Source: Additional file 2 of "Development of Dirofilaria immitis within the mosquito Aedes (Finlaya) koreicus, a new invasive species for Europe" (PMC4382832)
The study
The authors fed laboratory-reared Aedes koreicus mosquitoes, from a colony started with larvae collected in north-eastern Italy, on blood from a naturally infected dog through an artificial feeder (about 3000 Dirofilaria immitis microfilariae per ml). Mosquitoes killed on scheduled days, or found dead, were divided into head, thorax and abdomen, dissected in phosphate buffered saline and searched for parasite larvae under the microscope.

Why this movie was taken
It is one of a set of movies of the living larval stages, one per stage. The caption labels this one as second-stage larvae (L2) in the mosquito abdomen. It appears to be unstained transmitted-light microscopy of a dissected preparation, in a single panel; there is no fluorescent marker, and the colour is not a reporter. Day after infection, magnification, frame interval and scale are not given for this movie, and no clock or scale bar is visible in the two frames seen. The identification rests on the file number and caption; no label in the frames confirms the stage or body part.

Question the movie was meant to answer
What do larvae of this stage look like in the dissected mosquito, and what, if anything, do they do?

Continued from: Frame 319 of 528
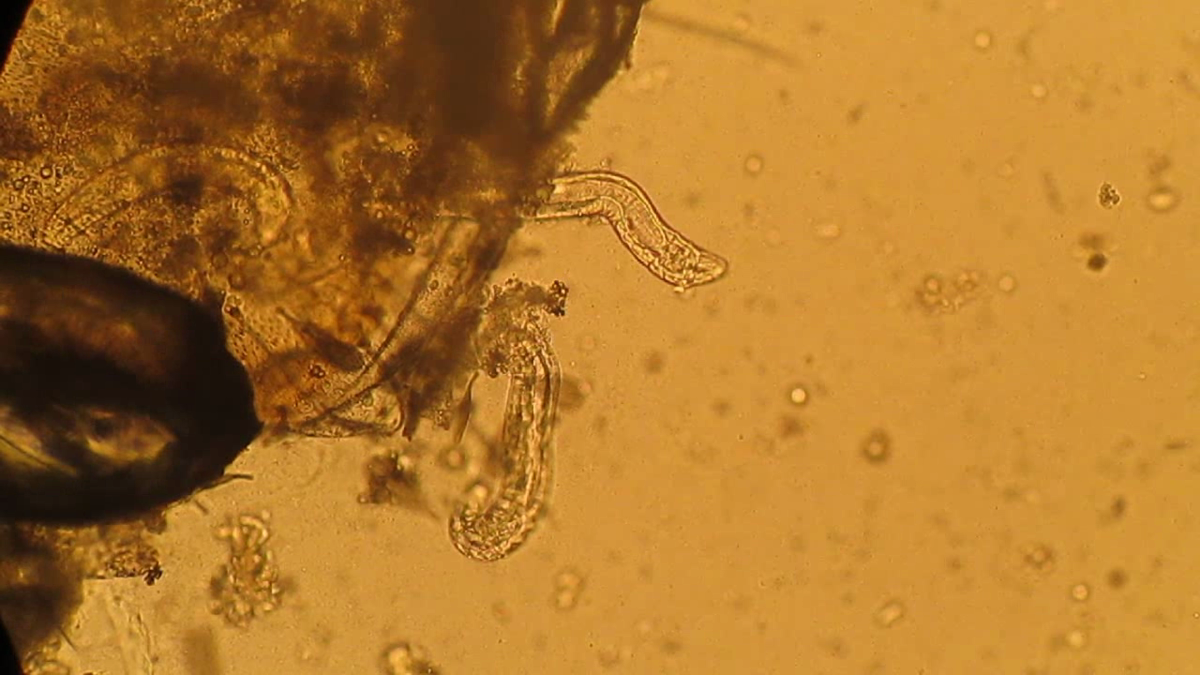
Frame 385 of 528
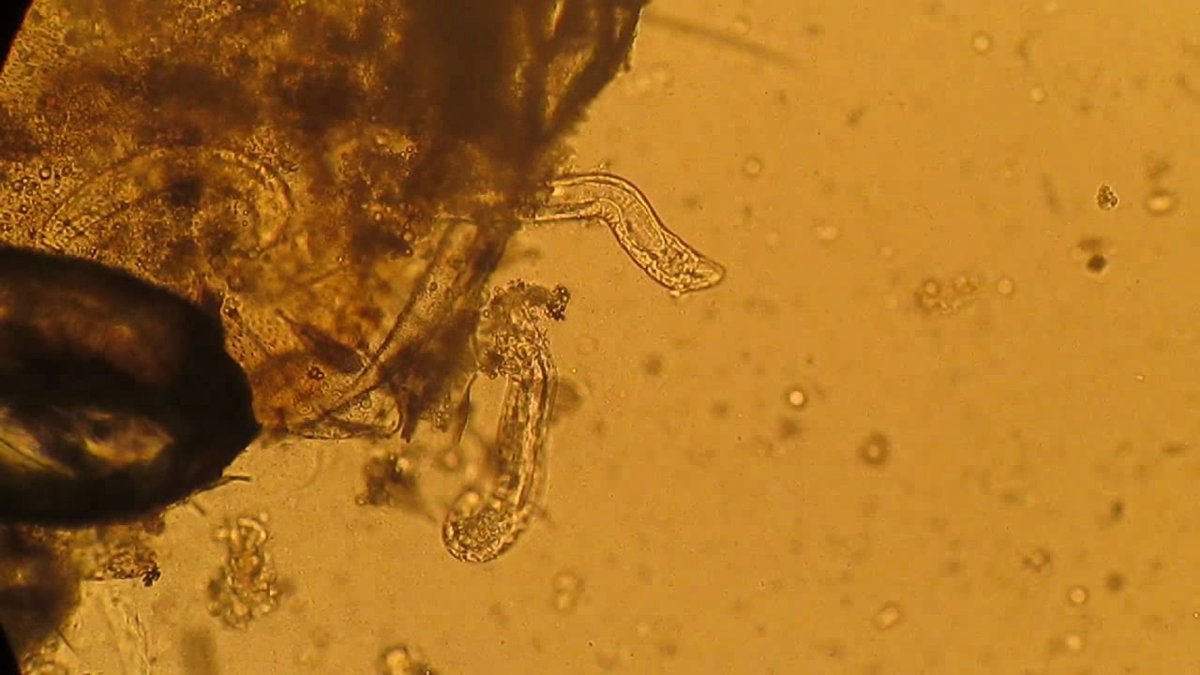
Both larvae are almost at rest, holding curved postures with only slow, slight adjustments. The lower larva keeps its hook while the curled end edges toward the host tissue and its outline narrows a little, as a small roll or tightening of the bend would produce. The upper larva lowers its tapered tip slightly, reversing a little of the lift seen across the last jump. These shifts slightly exceed the drift of the distant particles, so weak muscle activity is likely, though passive settling or cuticle recoil could also explain them.

Holding a hook without visible effort suggests sustained low muscle tone on the inner side, or a curvature the cuticle rests in. The step and its bead near the upper tip persist, so this end is still best read as a tail.

The debris clump stays attached, and the curved outlines in the host tissue remain still. After the earlier large movements, this fits intermittent activity, but stillness alone cannot distinguish rest from fatigue.

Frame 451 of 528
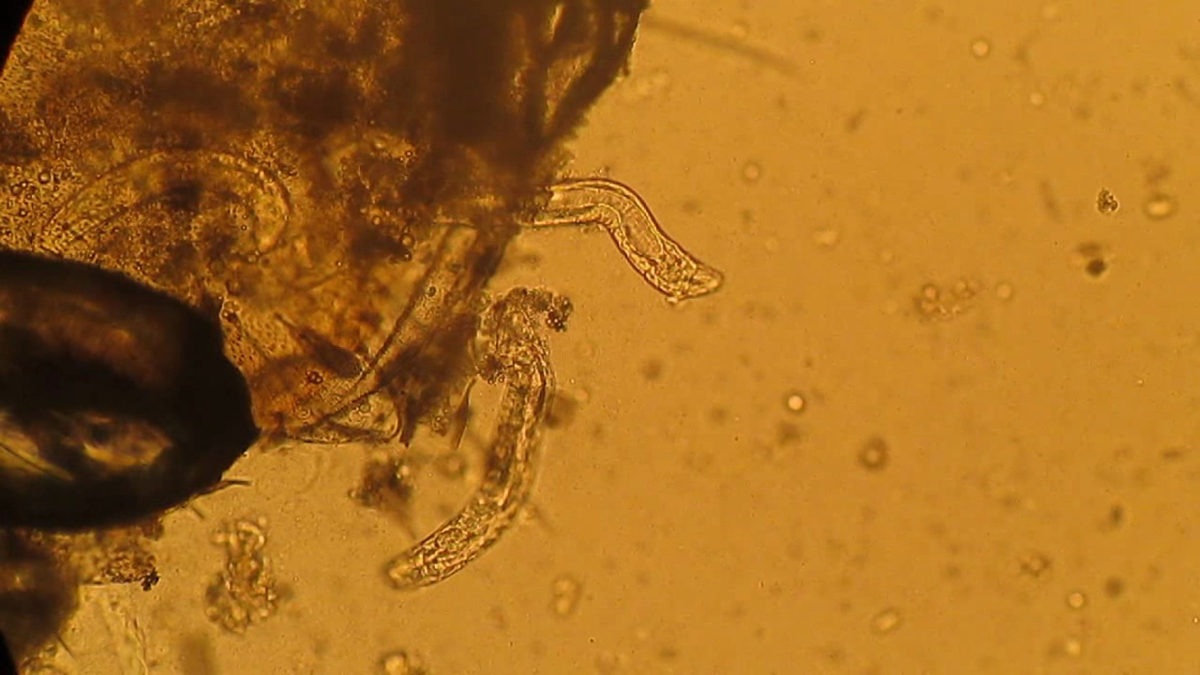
The lower larva ends its quiet spell and actively uncurls, reaching its hidden end away from the debris clump. For about the first half of the interval it stays hooked, barely adjusting; then the rounded outline gives way to a slender, granular stretch that extends steadily to the end. As before, the rounded outline was therefore a foreshortened or folded end, and the added length is unbending, not growth. The tip is still slightly blurred, so it probably remains partly out of the focal plane.

Renewed movement makes fatigue a poor explanation for the stillness noted last time and favours a pause between bouts. Relaxing muscle inside the hook, aided by body pressure and cuticle recoil, probably opens it. Debris near the moving end stays put, so flow is unlikely.

The base clump tilts slightly but stays attached, and a blurred body beside the worm, possibly the lost scale, shifts and darkens. The upper larva barely moves beyond the general drift, so activity is again confined to the lower stretch.

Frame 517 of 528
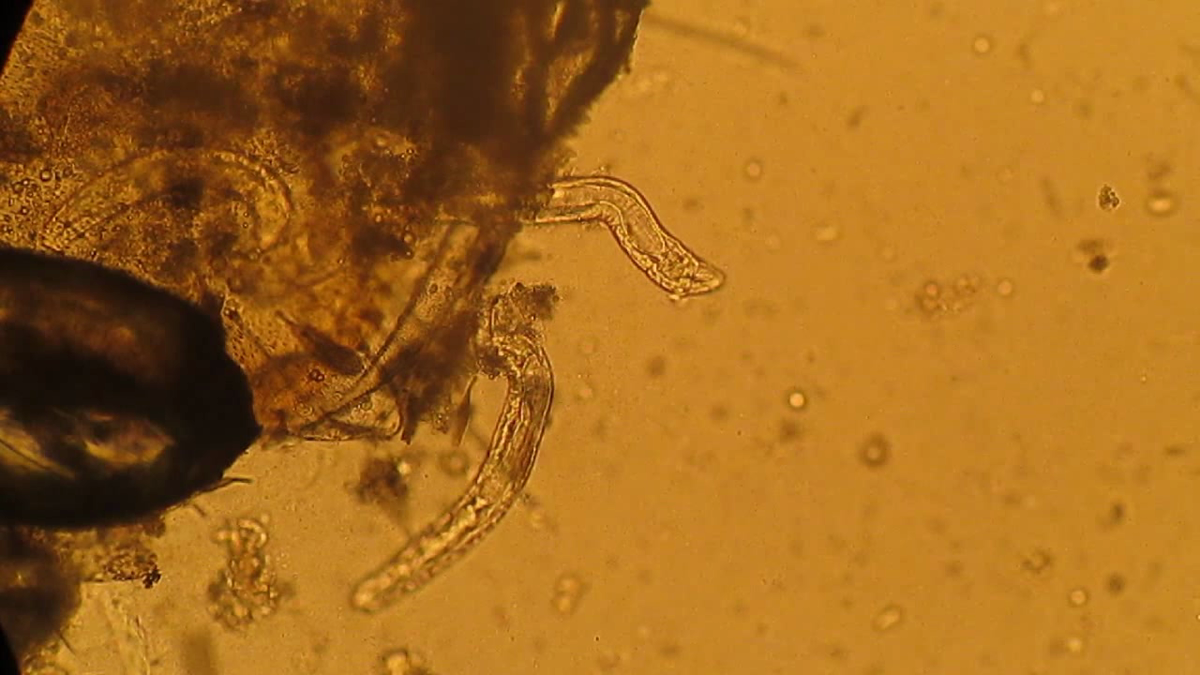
The lower larva keeps uncurling and probably rolls about its long axis as it reaches out into the saline. Its tip almost pauses at first, then advances steadily as the outer body straightens and the remaining bend gathers beside the debris clump. That sequence resembles the earlier unfolding and makes a repeated bend-and-extend pattern more likely.

The body wall near the base comes into focus, and lengthwise lines replace part of the granular view. In the second half of the interval several of these lines move together across the body, from its inner toward its outer side, while the body's own edges shift much less. A brownish patch crosses with them, and the blurred body beside the worm fades from view. Rolling explains this joint shift better than the worm sliding over a fixed scale. The patch itself may be gut contents or a scale stuck to the worm.

The clump tilts and changes outline but stays attached, so the worm appears to twist against a flexible anchorage without escaping. The upper larva holds its posture and the curved outlines in the host tissue stay still. The movement shows vigour in a living larva; it cannot confirm L2 or show that development will continue.

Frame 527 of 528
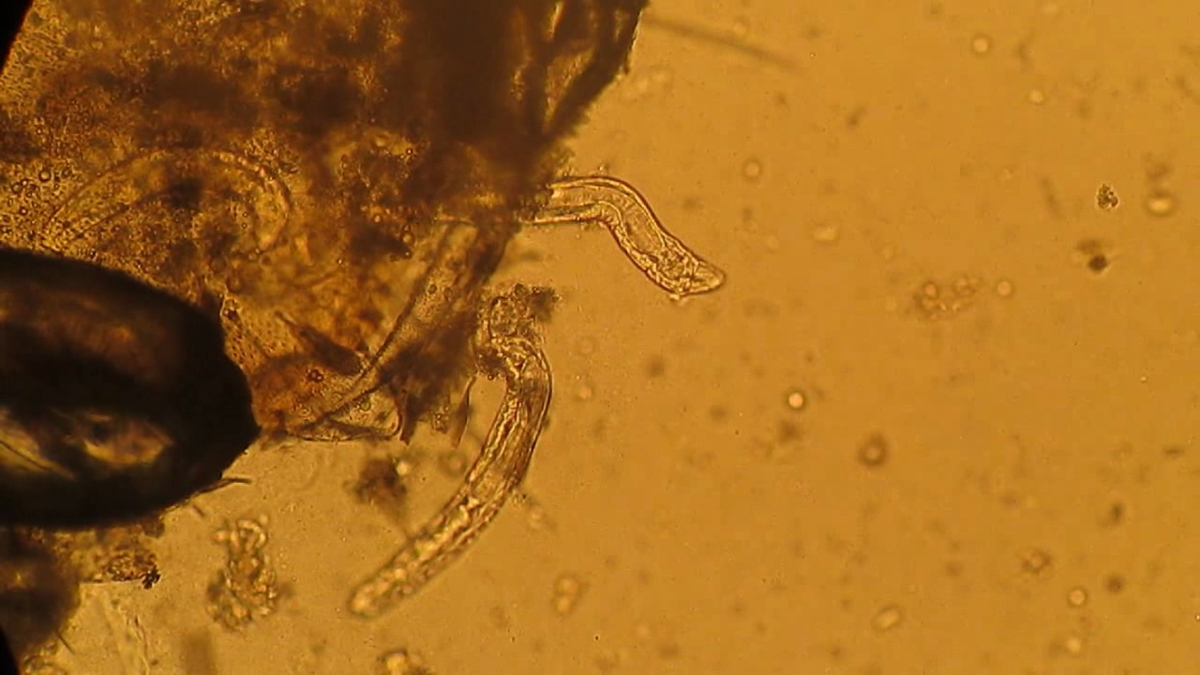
The lower larva is still finishing its reach as the recording ends, but the change is small. Its tip creeps a little farther into the saline and the outer body flattens slightly, by just more than the drift of the distant particles. The bend stays gathered beside the debris clump, which shifts its outline slightly without letting go. The lengthwise lines near the base give way to a more mottled view, and the brownish streak stays along the outer edge. This fits a slight continued roll but does not exclude a scale lying beneath the worm. Fading muscle activity or cuticle recoil could each produce so slow a movement.

The upper larva keeps its posture and the curved outlines in the host tissue remain still. Over the whole movie, the exposed larvae bend and extend in bouts separated by pauses, without visibly escaping. This shows living, muscular worms; their L2 stage and abdominal origin still rest on the caption.

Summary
In susceptible mosquitoes, *Dirofilaria immitis* develops in the Malpighian tubules. Here, dissection has exposed two larval stretches still lodged in torn host tissue or debris. Lengthwise body-wall muscle, acting against pressurised fluid and an elastic cuticle, probably bends them.

No clock is visible, so times are frame numbers, and the spliced clips are assumed to be in order. From 1 to 103 the lower stretch opens its sharp bend and arches out of the focal plane, while the upper one straightens near its tip. The recording jumps between 103 and 105, and both postures differ afterwards. The lower stretch then unfolds, mainly by 237, and slows by 303 to 317. After a second jump (317 to 319) it is hooked again, stays nearly still until about 420, then uncurls to 527, probably rolling between about 480 and 510. The upper stretch holds its posture through most of the later recording.

Distant particles stay put, so active bending explains the large movements better than flow. Apparent length changes reflect unfolding and tilt, not growth. Neither stretch visibly escapes, but the lower one's debris clump tilts and then, across the second jump, shifts more than a body width, so its anchorage is loose.

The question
The movie answers partly. It shows clearly what the larvae do: they bend, uncurl and reach in bouts separated by pauses, without visible escape (1 to 103, 105 to 237, about 420 to 527; near rest at 319 to 418). Frame 1 best shows the upper body: stout, smooth, with a long inner tube and, near the tapered end, a step with a bright bead that fits an anus and tail. The lower body is coarsely granular; its blunt end in frame 1 is foreshortened, and frame 237 shows the tip narrow and slightly pointed.

The movie does not establish that they are L2, that they came from the abdomen, or whether they are one worm or two. The appearance does fit an intermediate stage: the study's L1 movie shows a sausage larva with a threadlike tail, which is not seen here, and its L3 movie shows long, slender, coiling worms. In another *Aedes*, *D. immitis* averaged 284 by 28 µm on days 7-9 and 859 by 33 µm on days 10-14 (PMC5319011), but there is no scale here and whole length is hidden. No moult or secure tubule wall is visible. Movement shows survival, not future infectivity.

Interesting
1. The exposed stretches differ: the upper is clear with a distinct inner tube, the lower densely granular (1, 103, 303). They could be opposite ends of one worm, or larvae developing at different rates. The upper end is probably a tail: its bead keeps its place on the moving tip (1 to 103) and is there again at 319 to 527. If it is the anal plug, lost at the moult to L3 (PMC7724712), the worm is not yet L3; confidence is moderate, because a stuck particle could mimic it. Free the larvae whole, then stain nuclei and anatomical landmarks.

2. The lower stretch twice goes from folded to extended while the upper barely moves (105 to 237, 420 to 527). This could mean locally controlled muscle activity, or two worms acting independently. I am confident of the unequal movement, but not of a rhythm, because cuts hide the refolding. Track curvature in uncut recordings of intact larvae at controlled temperature, and compare larvae with muscle relaxed.

3. Curved parallel outlines persist inside the host tissue (303, 385, 527), about as far apart as the exposed larvae are wide. They could be another larva, a Malpighian tubule or folded cuticle. The matching width slightly favours a larva, but confidence is low, and their stillness excludes none of these. Focus through the tissue, dissect it, and identify any worm by microscopy and species-specific PCR.

